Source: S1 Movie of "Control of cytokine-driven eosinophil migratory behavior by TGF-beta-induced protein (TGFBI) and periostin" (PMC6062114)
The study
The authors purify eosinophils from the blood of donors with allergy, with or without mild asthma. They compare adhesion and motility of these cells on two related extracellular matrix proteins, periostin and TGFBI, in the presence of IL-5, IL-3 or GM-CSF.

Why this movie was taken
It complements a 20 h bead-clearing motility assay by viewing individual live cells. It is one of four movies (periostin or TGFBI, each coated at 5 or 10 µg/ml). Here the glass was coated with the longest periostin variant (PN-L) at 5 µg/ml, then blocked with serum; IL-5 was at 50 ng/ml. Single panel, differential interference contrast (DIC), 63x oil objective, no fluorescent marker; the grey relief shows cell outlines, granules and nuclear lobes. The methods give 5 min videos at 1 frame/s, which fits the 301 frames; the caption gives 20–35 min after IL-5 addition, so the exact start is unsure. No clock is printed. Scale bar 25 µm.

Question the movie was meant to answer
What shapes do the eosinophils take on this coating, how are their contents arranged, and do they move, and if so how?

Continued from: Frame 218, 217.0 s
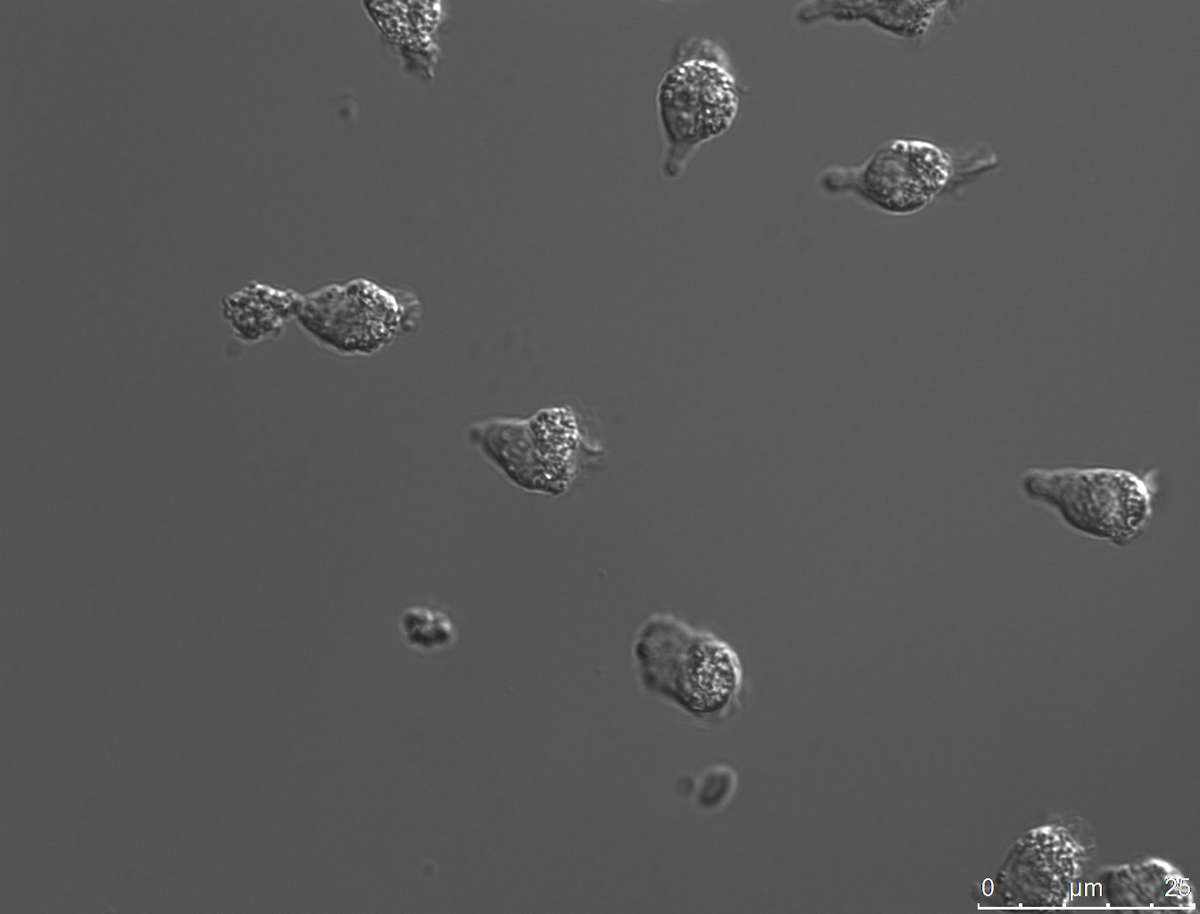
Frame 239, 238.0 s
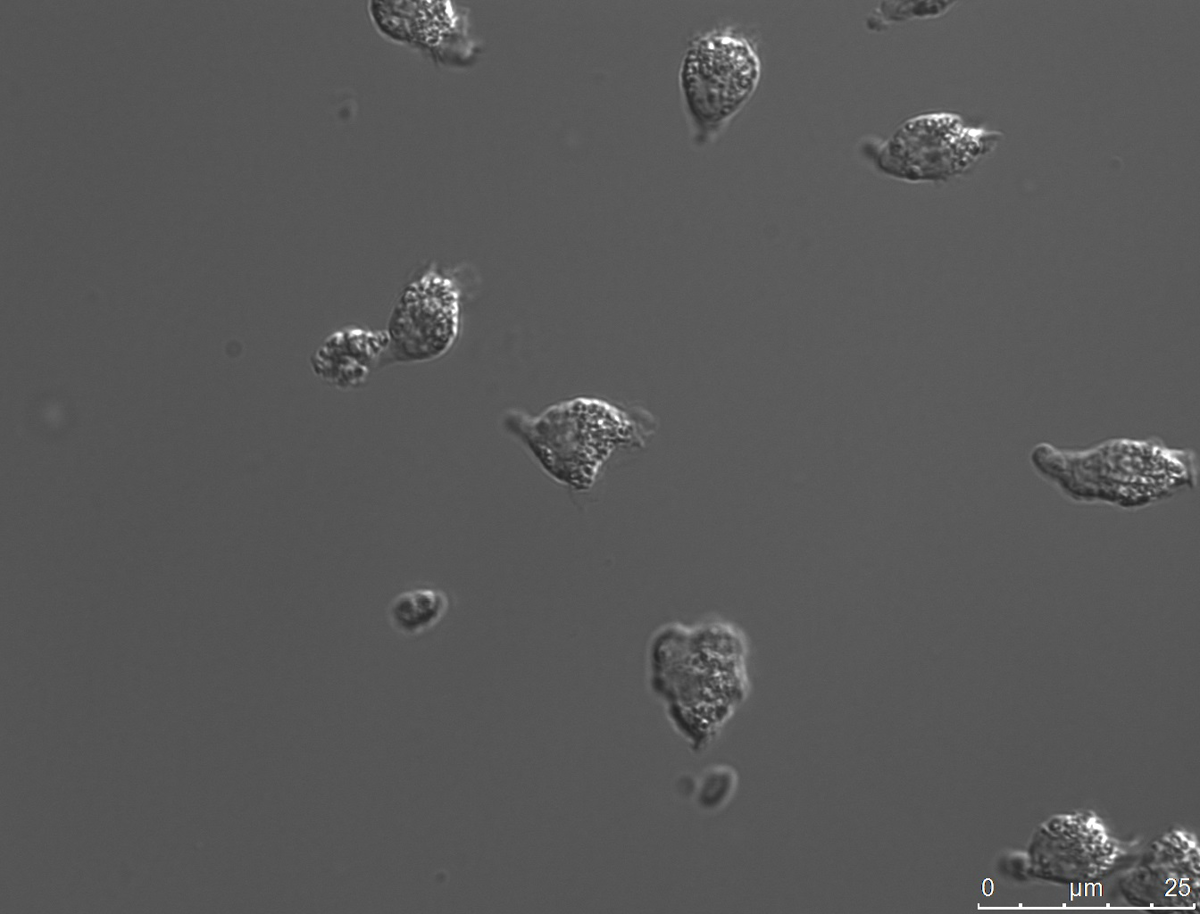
The eosinophils show that sorting of granules from the smooth rear is reversible. In the large central cell, granules spread out of their packed lobe by about 228 s and the boundary fades. The cell then opens a tapering front on its lower side, gaining about 3 µm. Its segregation was long-lived but not fixed, and the smooth rear remains only probably nuclear. The cell left of centre also mixes its contents as it rounds, then forms two granule-filled corners, probably competing fronts.

The upper-left cell turns sharply after 234 s. As its front swings up, the small granular body swings down around it by about 6 µm within 4 s, so the two remain mechanically linked.

In the cell with the finger, now the upper-right one, granules enter the finger's base and the rear gains about 6 µm. The tip swings about 3 µm sideways by 224 s but barely advances; it may then have become an adhesive front. The elongated cell, now the rightmost, does the reverse, stretching forward from a nearly fixed knob. The upper-edge cell now turns its veil toward the majority.

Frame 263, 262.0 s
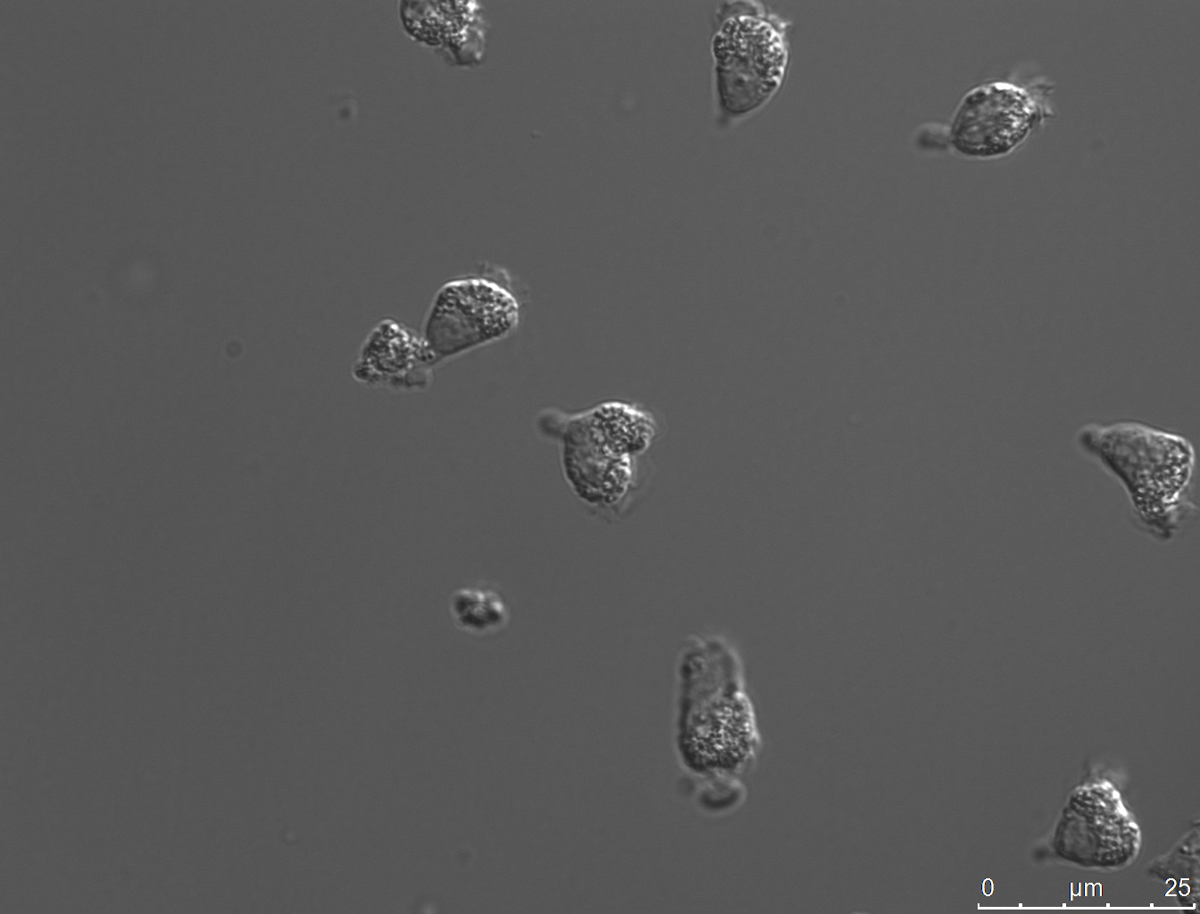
The eosinophils steer by opening a new side front, then bringing their rears after it. The rightmost cell first rounds its old front. A veil opens on its lower side by about 254 s and granules fill it by 258 s, turning the front through roughly a right angle while the knob gains about 5 µm. The lowest cell withdraws a process directed at its departing neighbour, then opens a frilled veil on another side.

The upper-right cell's finger disappears by about 250 s and a new frilled front replaces it, while the knob gains about 6–7 µm. If the finger was adhesive, as I suggested, it was only briefly so.

The large central cell repacks granules toward its new lower front, leaving a smooth rear opposite, so sorting follows polarity. Its front reaches a loose oval body, but uptake is not shown. Left of centre, two granular fronts still compete.

The upper-left pair advances about 5 µm, but a loose particle drifts about 7 µm the same way, so flow may assist the towing.

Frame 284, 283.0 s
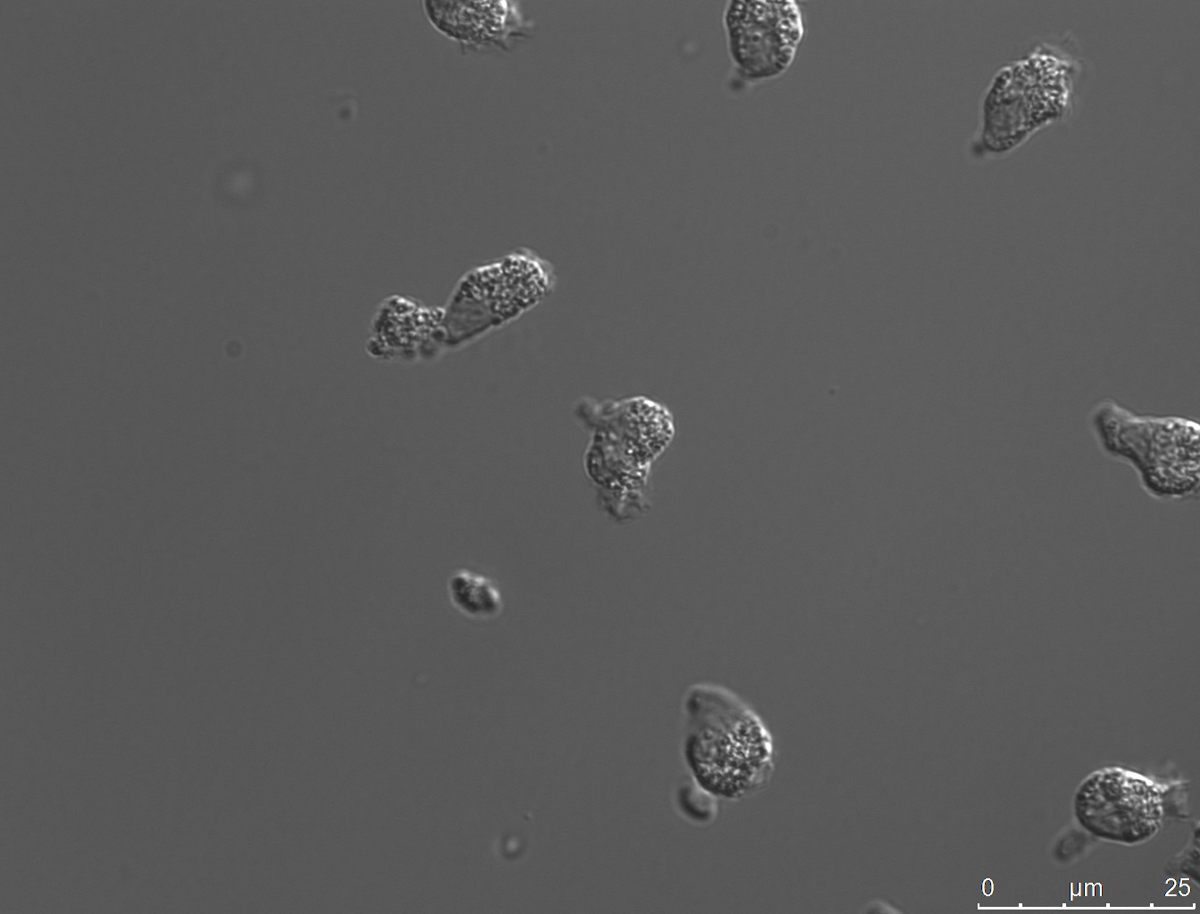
The eosinophils mostly convert new fronts into travel. The lowest cell rounds while its frilled veil swings about a quarter turn around the margin by 276 s. Granules reach the veil's base by 280 s, and the body follows by about 4 µm, suggesting that actin assembly moves around the cortex before the contents realign. The rightmost cell absorbs its lower process by about 276 s, undoing much of its right-angle turn. A waist leaves a broad, smoother tail that advances only about 3 µm.

The upper-left cell fills a curved, granule-poor flap by 280 s, with the small granular body still following. Left of centre, the two granular lobes merge by 272 s and then separate again, so that competition remains unresolved.

The large central cell draws its smooth rear in by about 5 µm behind packed granules. It heads more than 90° away from an out-of-focus particle that drifts about 15 µm the way the upper cells are going. Particles on the glass stay put. Flow may therefore bias other cells, but cannot drive this one. The oval body slides along its margin without visible uptake.

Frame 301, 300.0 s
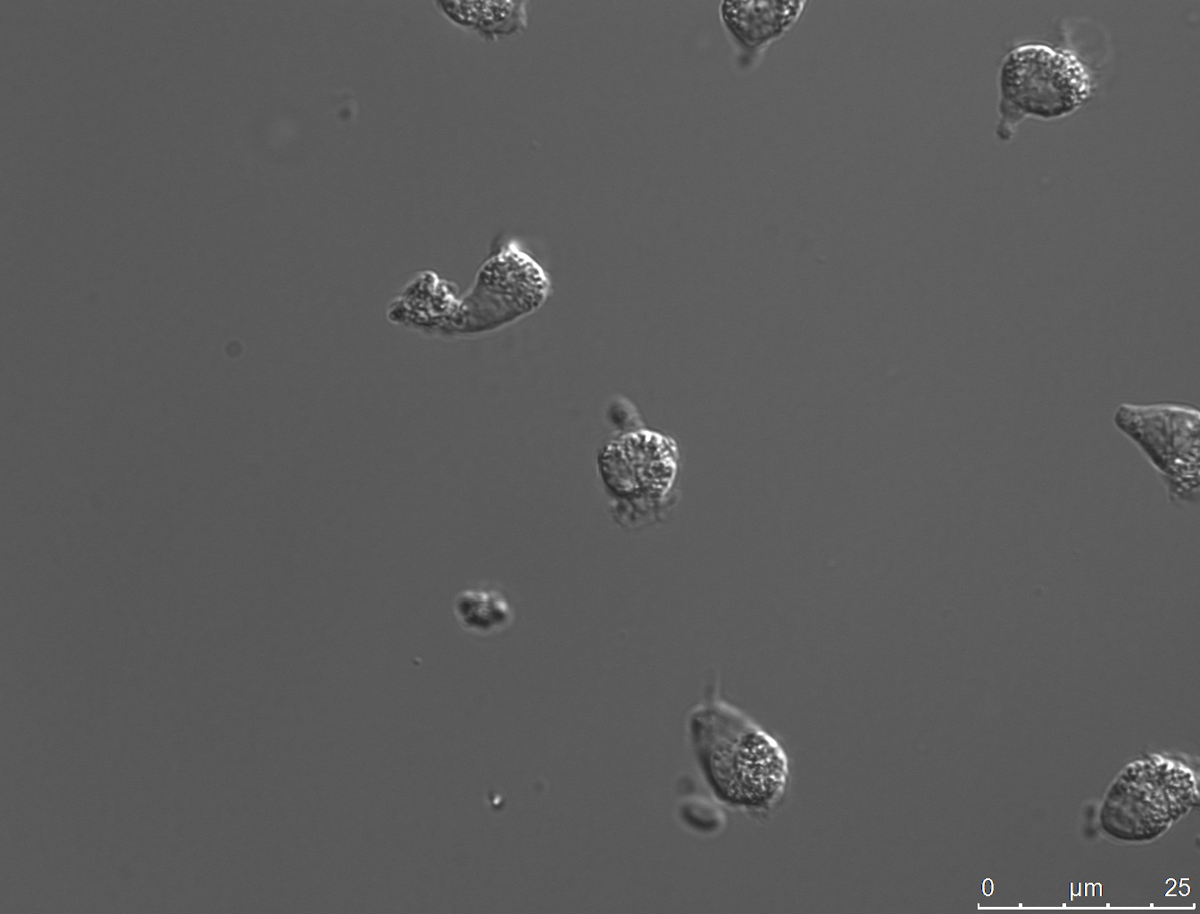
The eosinophils are still crawling as the movie ends, and one unresolved competition now tips toward a winner. Left of centre, a constriction separates the two granular lobes until about 294 s; the upper lobe then empties into the lower one by about 297 s. The cell rounds with a frilled veil only on its lower side, leaving its knob on a thin neck. The veil gains almost no ground, so this is repolarisation before travel. The rightmost cell renews its lower process, granules at its base, so the turn was only interrupted.

The lowest cell packs granules behind its front and leaves a smooth, probably nuclear rear. Body and knob advance about 3.5 µm. In the large central cell, the smooth rear gains about 2 µm and trails a fine spike by 297 s, probably a retraction fibre still gripping periostin. The upper-right cell rounds behind a ballooning, granule-free veil.

Over the movie, periostin with IL-5 supports repeated extension, granule inflow and rear release. Granule–rear sorting is common and reversible, and one cell held it for over two minutes; steering is loose. Without a matched control, the movie cannot separate periostin's effect from IL-5's.

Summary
IL-5-activated eosinophils crawl on periostin through repeated front extension, granule inflow and rear release. Many were already polarised at 0 s, and by 13 s bodies and rear knobs advanced together. Actin probably opens a thin, granule-poor veil; granules enter within seconds (65 s, 90 s, 177–182 s). Myosin contraction and adhesion release then probably bring the rear forward, as when the upper-right cell's knob gained about 7 µm by 116 s.

Granules often separated from a smoother, probably nuclear rear. This sorting lasted from a few seconds to tens of seconds, but was prolonged in the large central cell (about 80–220 s), mixed by about 228 s, then returned along a new axis by 262 s. Eosinophils steered by replacing fronts: the cell that first crawled roughly at right angles to the majority turned its lamella toward them by 116 s. Three cells followed throughout (upper-left, large central and this turning cell) ended roughly 45–55 µm from their starts, a net 9–11 µm/min, so pauses and rounding did not prevent sustained travel.

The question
The movie clearly answers shape and movement. Eosinophils alternate between elongated, wedge-like, waisted and rounded forms, usually with a frilled front and a knob or tail (0, 65, 116 s). They crawl by amoeboid steps; the starting and final frames show the large displacements, while 177–217 s shows extension before rear release.

Contents are answered partly. Granules commonly lie behind the lamella with a smoother rear (116, 217, 300 s), but unlabelled DIC cannot confirm the nucleus there. Many knobs shrink to stubs or thin tails, so they are not dependable nucleopods. The movie cannot show periostin dependence, receptor use or IL-5 dependence, because it contains no controls. In earlier work, purified blood eosinophils adhered to periostin only after stimulation with IL-5, and did so through αMβ2 (PMC3612688).

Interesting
1. Most eosinophils travel in a similar direction, and several loose bodies also drift that way. Gentle flow or a soluble gradient may orient fronts. The shared direction is clear, and headings scatter much more in the companion movie on denser periostin, so the bias need not come from periostin itself. Its cause is uncertain: particles on the glass stay put, and the large central cell crawled more than 90° away from a drifting particle's path at 283 s. Reverse or stop the flow with tracer beads present.

2. The upper-left cell pulls a small granular body for most of the movie, and the neck stretches until 207 s and recoils by 209 s. A mechanical link is likely; the body could be a fragment, platelet or damaged cell. Label membranes, DNA and CD41, then cut the neck by laser.

3. Granules and smooth rear separate, mix and re-sort as polarity changes. Granular cytoplasm may flow past a stiffer, slower nucleus. The sorting is clear, the mechanism moderately likely. Image DNA, granules and myosin together, with and without mild myosin inhibition.

